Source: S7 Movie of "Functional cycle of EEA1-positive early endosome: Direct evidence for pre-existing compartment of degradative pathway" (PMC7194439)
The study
The authors add the growth factor EGF to cultured cells, so that its receptor (EGFR) is taken up in a roughly synchronous wave, and follow the vesicles that carry it by confocal microscopy of fixed and live cells.

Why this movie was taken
Endosomes in most cell lines are too small to show detail. PAE A11 cells (porcine aortic endothelium stably expressing EGFR-GFP) have enlarged endosomes when the receptor is highly expressed. Green is EGFR-GFP, which can label many membranes, including Golgi, exocytic vesicles, plasma membrane and endosomes. Red is EGF coupled to quantum dots (QD655), marking the ligand; overlap looks yellow to orange. The early endosome protein EEA1 is not labelled here. Serum-starved cells got EGF-QD655 for 5 min, were washed and kept at 37°C. Single panel, enlarged region, one frame every 4.92 s; the printed clock (min:s) runs from 00:00 to 04:55. Filming began 27 min after stimulation by the movie caption (24 min by the figure legend). Scale bar 3 µm.

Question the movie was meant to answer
How do endosomes carrying EGF and its receptor move and behave relative to one another about half an hour after uptake begins?

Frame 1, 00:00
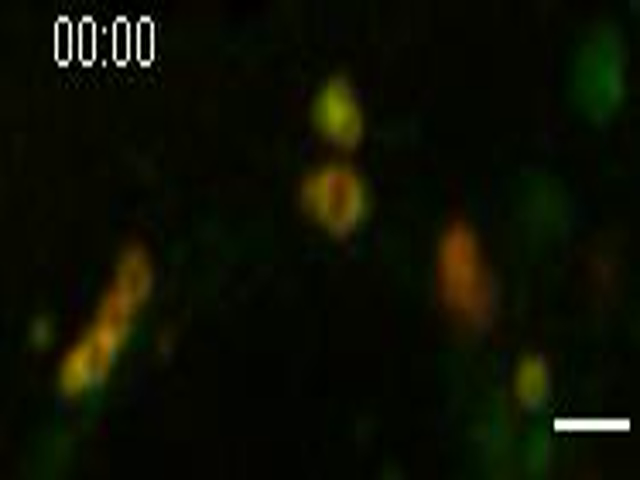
About half an hour after a short EGF pulse, these endothelial cells hold internalised ligand and receptor together in enlarged endosomes. EGF binding activates EGFR at the plasma membrane, and the complexes enter in small endocytic vesicles that deliver them to early endosomes. From other work, these endosomes move along microtubules, tether and fuse through Rab5, EEA1 and SNAREs, and either recycle EGFR or sort it into intraluminal vesicles bound for lysosomes. The movie asks whether such cargo-laden endosomes stay apart, touch briefly or merge at this stage.

At present the endosomes differ in content. One central endosome, roughly 2 µm across and nearly circular once the vertical stretch of the recording is allowed for, carries EGFR-GFP around its rim with EGF-QD655 concentrated inside, perhaps on intraluminal vesicles or in the lumen, which this resolution cannot distinguish. Its close neighbour holds relatively more receptor signal, and a dim gap still separates the two. Another endosome nearby is dominated by ligand, while an elongated row about 4.5 µm long is probably several endosomes clustered together, though a tubular one is possible. Bodies with EGFR-GFP but little ligand could be biosynthetic or other membranes that the EGF wave has not reached. Closeness in one frame shows neither tethering nor fusion; motion over time must test that.

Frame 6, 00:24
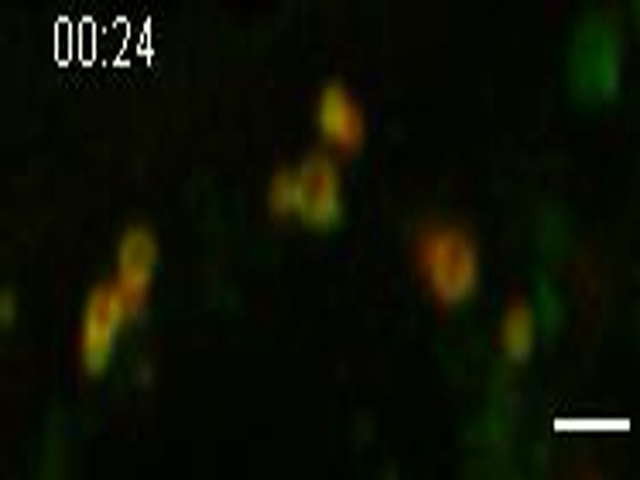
The endosomes jostle and rearrange within small groups while largely keeping their separate identities. The elongated row resolves by 00:24 into at least two offset bodies, one a receptor-rimmed ring, which favours the cluster reading over a single tubule. From about 00:14 a smaller endosome carrying both EGFR-GFP and EGF-QD655 becomes distinct beside the central one and stays in contact. Because a shoulder was already there at the start, it is probably a tethered neighbour swinging into view, although fission is possible.

The receptor-rich endosome above now shows a ligand-rich part at its side, either a second endosome rotating into focus or an uneven cargo domain. The ligand-dominated body becomes rounder with a clearer EGFR rim, probably by turning or changing focal depth rather than by gaining receptor. A small EGFR-positive endosome approaches it, covering just over 1 µm in 24 s, far slower than the 1-2 µm/s of long microtubule runs by early endosomes in other cells (PMC3167862). No merger is evident; tethers such as EEA1 could hold these contacts, but none is labelled.

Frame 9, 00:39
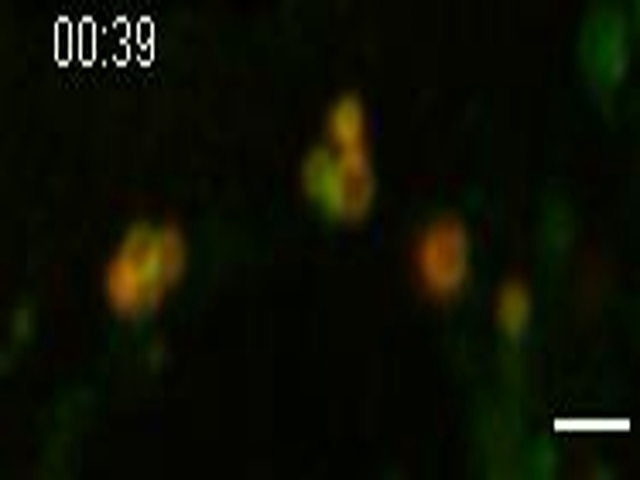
The endosomes are drawing into tighter groups and rolling around one another, without clear evidence of fusion. The elongated cluster shortens from about 4 to 3 µm in 15 s and now shows at least three bodies: an EGFR-rimmed endosome between two ligand-richer ones. The rim persists and the ligand stays unevenly distributed, whereas full fusion should give one shared outline and, in time, mixed contents. Tethers that hold membranes together while letting them pivot would explain this, with motors or cytoplasmic jostling probably supplying the movement.

The upper endosome closes its gap with the central one by 00:29, and they remain apposed at 00:39, still with a notch between them. The smaller partner beside them now looks receptor-rich, but as the trio rearranges quickly, this may be rotation, focus or swapped identities rather than ligand loss. Overlap in depth could also mimic contact. The ligand-dominated endosome and its small neighbour remain over 3 µm apart, so that approach has not yet produced contact.

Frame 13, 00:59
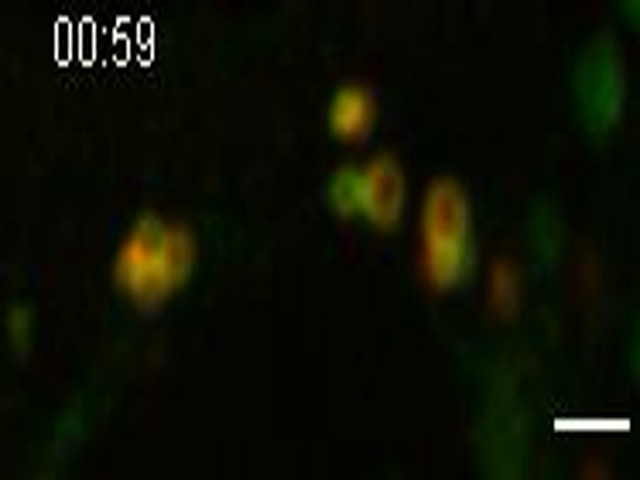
Endosome contacts are proving reversible: the upper endosome of the central trio stays attached to its partners until 00:54, then separates within one 5 s frame, leaving a dark gap and rounding up. The other two keep distinct EGFR rims and move away together by just under 1 µm, as a bound pair would. Tether release under opposing motor pulls would probably explain this. A ligand-rich neck at the junction at 00:49-00:54 leaves open fission of a membrane bridge, or a connection now out of focus.

The ligand-dominated body, treated earlier as a single endosome, now looks like a cluster: from 00:49 it lengthens from about 2 to 2.5 µm, resolving into a ring with ligand inside, a receptor-rich lobe and a ligand-rich flank. Overlapping neighbours rotating into view fit better than new fusion. Its small companion dims but remains separate, so it did not supply the lobe. The leftmost cluster stays compact, still showing internal boundaries.

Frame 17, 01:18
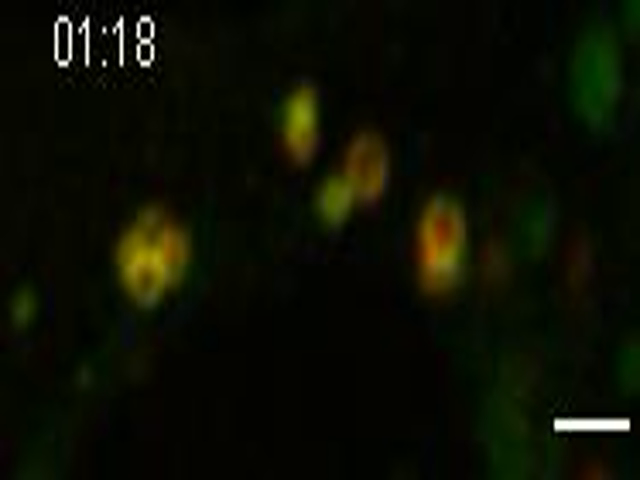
The endosome pair keeps its bond while the partner that detached leaves. At 01:03 the freed endosome stretches a tapered, ligand-richer end almost back to the pair, then moves away, covering about 2 µm in 20 s. Its rounded outline at 00:59 was therefore temporary, perhaps an end-on view. The stretch could be a motor pulling on the membrane, or two overlapping bodies with different cargo ratios.

The pair stays in contact but pivots by roughly 30°, mostly between 01:13 and 01:18. One member stays receptor-rich and the other holds more EGF-QD655 inside its EGFR rim, so their contents have not visibly mixed. This favours a flexible tether over completed fusion, although a narrow bridge would escape this resolution.

The ligand-dominated cluster shifts its ligand core, flank and receptor-rich lobe without splitting. Its small companion loses most of its EGFR-GFP signal but stays faintly visible by its ligand, about 2 µm from the cluster, so it has probably slipped partly out of focus. The leftmost cluster shows clearer internal rims, including a dim-centred ring, supporting several packed endosomes rather than one merged compartment.

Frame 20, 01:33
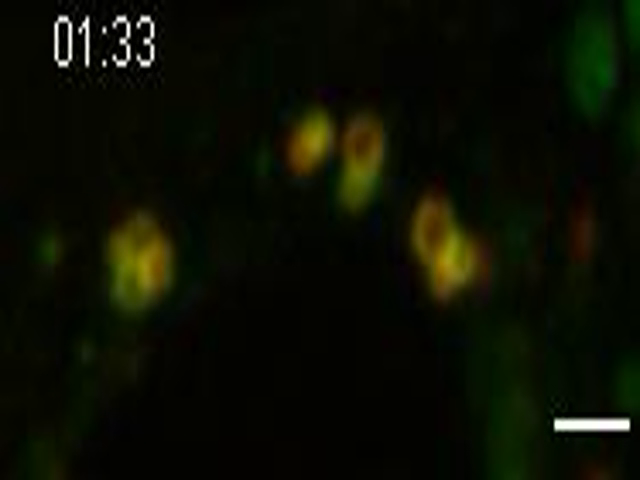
The endosomes continue to regroup without visibly pooling their cargo, and release from a partner does not rule out coming back. The freed endosome and the pair draw together by 01:28, their centres going from about 2.6 to 1.9 µm apart, but a narrow gap remains at 01:33. The pair swings about 60° between 01:23 and 01:33 without separating, the receptor-rich member staying distinct from the ring that holds ligand. That again favours a flexible tether, although a thin membrane bridge is still possible.

The ligand-dominated cluster opens out by 01:28 into an EGFR-rimmed ring with ligand inside and a receptor-rich lobe beside it, supporting overlapping endosomes that rotated apart in view. Its small companion, which has been closing in since filming began about 4 µm away and can be followed by its ligand through its dim phase, reaches the lobe by 01:33. This is an apparent new contact, unless they overlap in depth. The leftmost cluster stays packed, its internal boundaries still visible. Motor pulls and cytoplasmic movement probably bring these endosomes together more often than they fuse.

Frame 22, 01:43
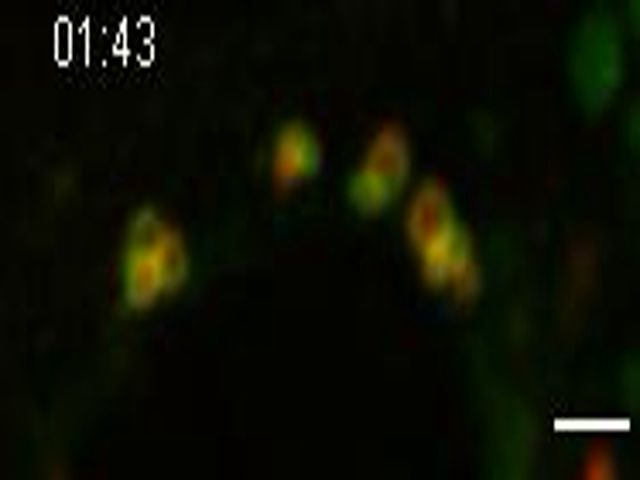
The freed endosome and the pair part without ever making lasting contact. They come closest at 01:38, still with a narrow gap, then the freed endosome's centre goes from about 2 to nearly 4 µm from the pair's ring in 5 s as each moves about 1 µm in opposite directions. Opposing motor pulls would explain this, though the microtubules are unlabelled. The pair stays joined while tilting by about 35°, its receptor-rich member still distinct from the ligand-holding ring, and now lies close to the ligand-dominated cluster with a thin gap between them.

That cluster straightens into a chain about 3 µm long. The small rimmed body at its far end is most likely the companion that arrived at 01:33, now held in contact, since its ligand can be followed into this position; an EGFR rim shows on it as it returns to focus. The leftmost cluster resolves into three rims, one dim-centred and two with more ligand, the clearest sign yet of packed, unfused endosomes. The freed endosome keeps receptor-rich and ligand-rich sides, from either cargo domains or two overlapping bodies.

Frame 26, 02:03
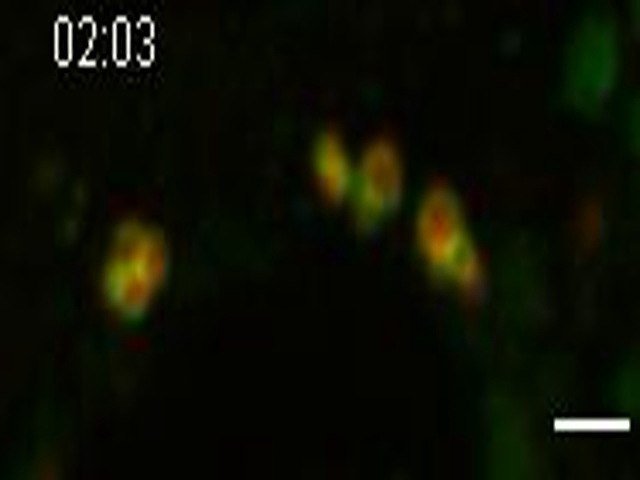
The freed endosome appears to re-engage its former partners about a minute after release, so these attachments can re-form as well as break. It closes in until its EGFR-positive edge meets the pair's receptor-rich member at 01:58. At 02:03 it remains alongside, narrower and more elongated, with its centre about 2 µm from the ligand-holding ring, compared with nearly 4 µm at 01:43. The receptor-rich member dims, probably by slipping out of focus, so neither renewed tethering nor fusion is certain.

The leftmost cluster gives stronger evidence for flexible attachment: two endosomes splay apart into a V at 01:53, both still joined to a third at its base, then fold together by 02:03. All three keep their own rims. One loses its visible ligand core at 01:53 and regains it within 10 s, too fast for real sorting and best explained by focus or rotation.

The ligand-dominated chain briefly compacts and extends again without splitting. Across the groups, contact still does not visibly lead to mixing.

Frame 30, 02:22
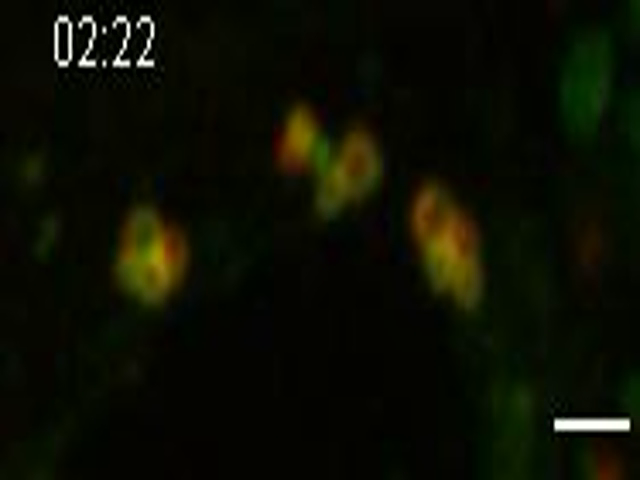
The returning endosome appears to have truly re-engaged the pair: an EGFR-rich link with little visible ligand joins it to the receptor-rich member from 02:07 to 02:22. The three also drift the same way while flexing into a V by 02:12. At 02:22 the link is a narrow body, and the returning endosome's centre is about 2.6 µm from the ligand-holding ring. It could be a small endosome wedged between them or a membrane tubule; a protein tether would itself be invisible here. Ligand stays at the returning endosome's far side, so no content mixing is evident. The receptor-rich member is clearly visible again, so its dimming at 02:03 was probably focus or rotation.

The ligand-dominated chain broadens, with its main ligand core giving way to two foci side by side by 02:22, more likely neighbours pivoting into view than fission. The leftmost cluster narrows at 02:12, then reopens into a dim-centred EGFR rim, a ligand-rich flank and a lower ring, again indicating flexible attachment without visible coalescence.

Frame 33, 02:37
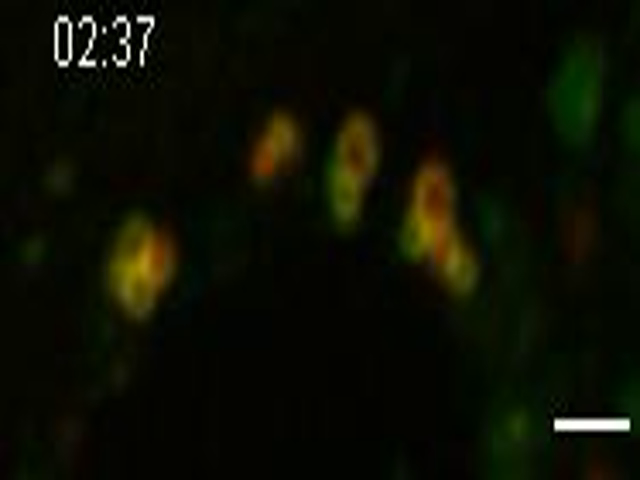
The re-engaged endosome loses its visible link to the pair, so this second attachment also proves reversible. The EGFR-positive link is drawn out to a little over 1 µm at 02:27, fades and thins by 02:32, and is gone at 02:37, leaving a dark gap of about 1 µm. A stretched membrane tubule that broke or retracted would fit this better than the small wedged endosome suggested earlier, though the link could simply have left focus. A receptor-rich edge on the pair at 02:37 may be retracted membrane. The pair stays joined, pivoting about 30° from 02:27, and ligand remains in the ring and at the departing endosome's far side, so no mixing is evident.

The ligand-dominated chain forks by 02:37: a receptor-rich lobe and a ligand-bearing tail splay apart beneath a ligand-filled, EGFR-rimmed ring. Both still touch it, again suggesting flexible attachment. The leftmost cluster stays packed, keeping its ligand-rich flank.

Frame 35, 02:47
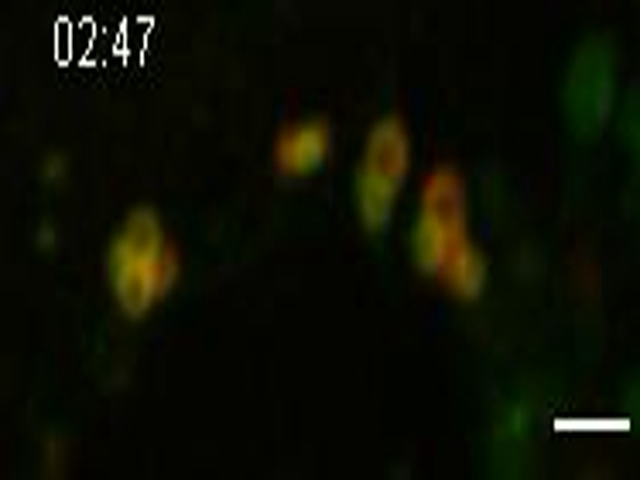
The freed endosome and the pair now travel the same way without a visible link, so moving together does not prove attachment. Both shift about 1 µm toward the ligand-dominated cluster in 10 s, the pair steadily and the freed endosome mostly in the last 5 s, while their centres stay a little over 3 µm apart. The leftmost cluster barely moves, so this is not drift of the whole field. A shared microtubule path or local cytoplasmic flow would explain it, and a link out of focus remains possible. The freed endosome also turns by about 35°, still with ligand at its far side.

The pair closes to within a thin gap of the ligand-dominated cluster, whose fork folds up as its lobe and tail draw together. Ligand looks brighter at their junction and weaker in the ring, probably through rotation or focus rather than transfer. The leftmost cluster now shows two stacked EGFR rims beside its ligand-rich flank, so it remains unmerged.

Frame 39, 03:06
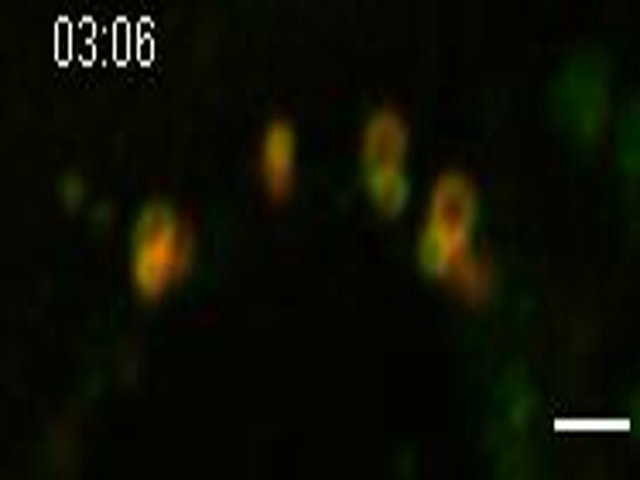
The shared travel of the freed endosome and the pair has ended, which supports the earlier doubt that they were linked. The freed endosome turns by roughly 80°, swinging its ligand-rich end toward the dark central area, then moves about 1.2 µm away between 02:57 and 03:06. Its centre is now just over 4 µm from the pair. A motor engaging one end could both turn and pull it.

The pair hardly travels but pivots by about 40°, mostly by 02:52, its ring and receptor-rich member still joined, and it never closes the thin gap to the ligand-dominated cluster. That cluster keeps its ligand-filled ring, lobe and tail.

The leftmost cluster shifts almost 1 µm toward the freed endosome, while two faint EGFR-positive bodies shift the same way behind it, perhaps on a shared track or in local flow. Its stacked rims blur from 03:02 around a bright ligand focus. Fusion could do this, but the flank stays distinct and the length barely changes, so rotation or overlap is likelier.

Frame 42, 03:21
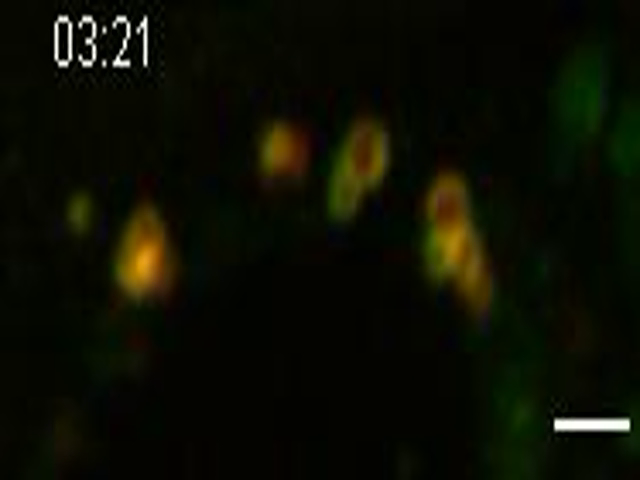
The freed endosome and the pair are approaching again, though both attachments seen earlier broke. The freed endosome first turns by about 90° over 10 s, swinging its ligand-rich side around to face the pair. The pair tilts by roughly 45°, mostly by 03:11, then moves nearly 1 µm toward it in the last 5 s. Their centres are now about 3 µm apart and a gap remains, so there is no contact yet. That late, quick step suits a motor pull. The pair still holds its ligand mainly in the ring.

The two small EGFR-positive bodies beside the leftmost cluster draw together and read as one spot from 03:16. This is a candidate fusion, but overlap or focus loss could also explain it. The leftmost cluster tapers, and its ligand-rich flank nearly disappears into one bright focus, making fusion harder to exclude than at 03:06, though rotation would look the same. The ligand-dominated cluster folds its fork closed while keeping its ligand-filled ring.

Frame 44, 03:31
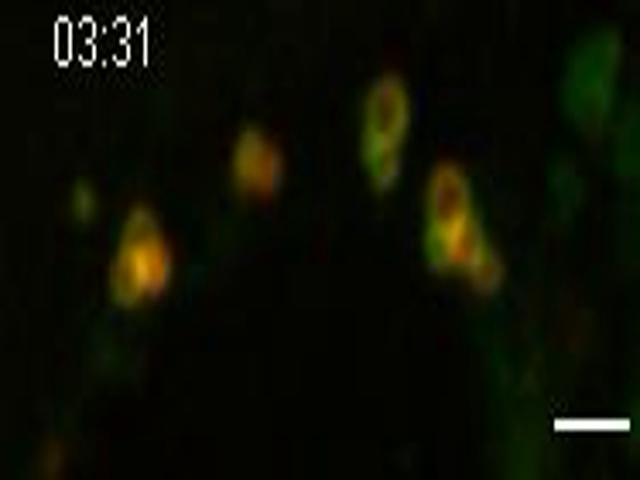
The renewed approach ends without contact: the freed endosome and the pair move apart steadily, their centres going from about 3 to just over 5 µm apart in 10 s. Each moves more than 1 µm in a different direction, so motors pulling along separate paths are a likely cause. The pair travels as a unit while pivoting about 25° into line. Its shared outline looks smoother by 03:31, as an early merger might, but ligand is still mainly in the ring and the receptor-rich member is still distinct, so end-to-end alignment explains it as well.

The leftmost cluster regains its ligand-rich flank, separated by a notch from a receptor-rich part, beneath an EGFR rim. This weakens the fusion reading left open at 03:21 and favours rotation. The ligand-dominated cluster's tail shortens into a small rimmed body angled outward, still touching its neighbours, while the ligand-filled ring persists. The small EGFR-positive spot stays single but dims, leaving its possible fusion unresolved.

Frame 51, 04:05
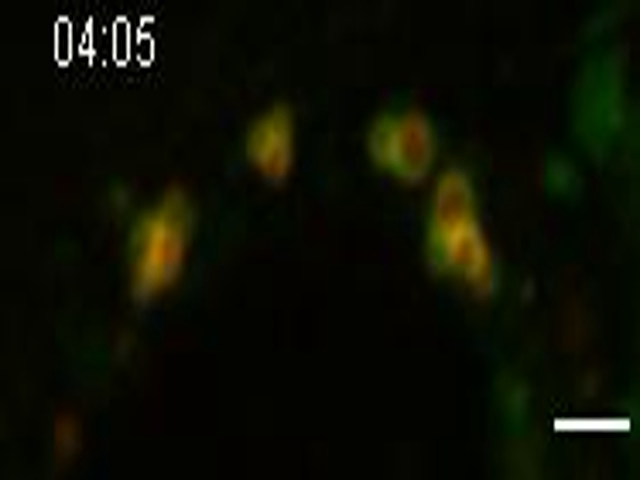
The EGFR endosome pair runs out and back as a unit, showing that its bond survives abrupt reversals. It travels about 1.7 µm away from the ligand-dominated cluster by 03:41, reverses to return about 1.3 µm in the next 5 s, and moves toward the cluster again by 04:05, leaving almost no gap. Opposing motors switching control, or a change of track, would explain this. Meanwhile the receptor-rich member swings roughly 90° around the ring to lie beside it. A boundary remains and ligand stays mainly in the ring, weakening the early-merger reading left open at 03:31.

A faint EGFR-positive streak without visible ligand trails from the receptor-rich member at 03:36 and 03:46 and is gone by 03:56. It is probably a transient tubule, perhaps pulled by a motor or carrying receptor to recycle, but blur could contribute.

The freed endosome stays about 5 µm away. The leftmost cluster lengthens, and the other cluster's tail folds inward while its ring persists.

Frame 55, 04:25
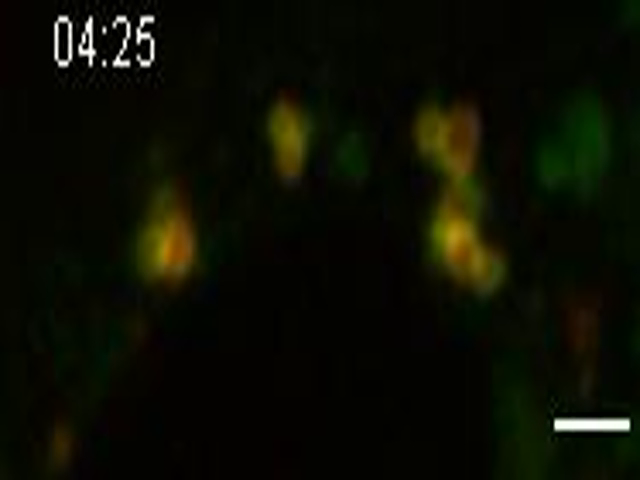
The EGFR endosome pair finally docks onto the ligand-dominated cluster, its ligand-holding ring meeting the cluster's ring by 04:10 and staying against it through 04:25. After contact the pair moves on about 1.5 µm and pivots upright over the contact without letting go, as a flexible tether would allow. At 04:15 EGF-QD655 looks almost continuous across the junction, but a waist and separate outlines show again at 04:20, so overlap or a brief narrow bridge fits better than full fusion. The cluster's ring loses visible ligand by 04:25; this could be transfer, but rotation or focus has caused similar changes before.

The receptor-rich member extends an EGFR-positive projection by 04:15. A faint body without visible ligand lies beside it at 04:20 and about 2 µm further away at 04:25, a motor-like 0.4 µm/s if it is the same body. This may be a recycling carrier that budded off, though a passing vesicle is possible.

The leftmost cluster shortens, and the freed endosome shifts slightly.

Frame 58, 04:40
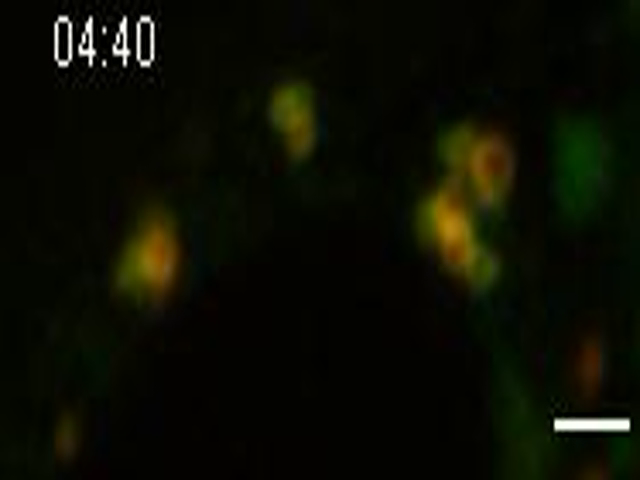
The EGFR endosome pair rolls around the cluster it docked on rather than merging with it. By 04:35 it has tilted more upright, and by 04:40 its ring, still rimmed by EGFR around a ligand core, has swung about 1.4 µm from its 04:25 position to lie beside the cluster instead of over its end. At 04:40 a dim gap separates the rings, while the receptor-rich member lies against the cluster's ring. Contact has apparently passed from one partner to the other, as re-tethering might do, though overlap in depth is possible. Ligand is visible again in the cluster's ring by 04:35, so its loss at 04:25 was probably rotation or focus, not transfer.

The possible recycling carrier stops moving away: it shifts back about 1 µm by 04:30, gives way to two fainter spots at 04:35, and is gone at 04:40. It may have divided or left focus, so its sustained motor run is now doubtful.

The leftmost cluster shifts almost 1 µm, its receptor-rich flank reappearing beside the ligand core.

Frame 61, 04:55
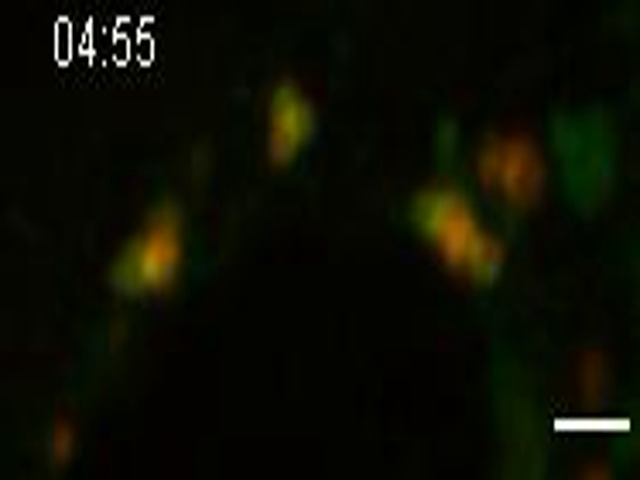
The docked EGFR endosome pair comes off the ligand-dominated cluster, so this attachment, after at least 35 s, also proves reversible. The contact through the receptor-rich member narrows by 04:45 and is replaced by a dark gap by 04:50, while the ligand-holding ring shifts about 1 µm away by 04:55. A motor pull against a weak tether would fit.

The receptor-rich member thins to an EGFR edge at 04:50 and is not recognisable at 04:55, when a smaller ligand-bearing body flanks the ring. Rotation or focus could explain this, so the pair's bond can no longer be confirmed. A faint EGFR-positive streak left above the cluster could be a drawn-out tubule or the out-of-focus member.

The cluster's own ring is no longer distinct from 04:50, so rotation or a late merger there cannot be separated. Its tail, most likely the companion captured at 01:33, shows a ligand core from 04:45 and is still attached with its own outline, the longest contact seen to form here at over three minutes. The leftmost cluster still has a distinct receptor-rich flank, and the freed endosome stays nearby. Across five minutes, endosomes tether and pivot, and many release, without demonstrable full fusion.

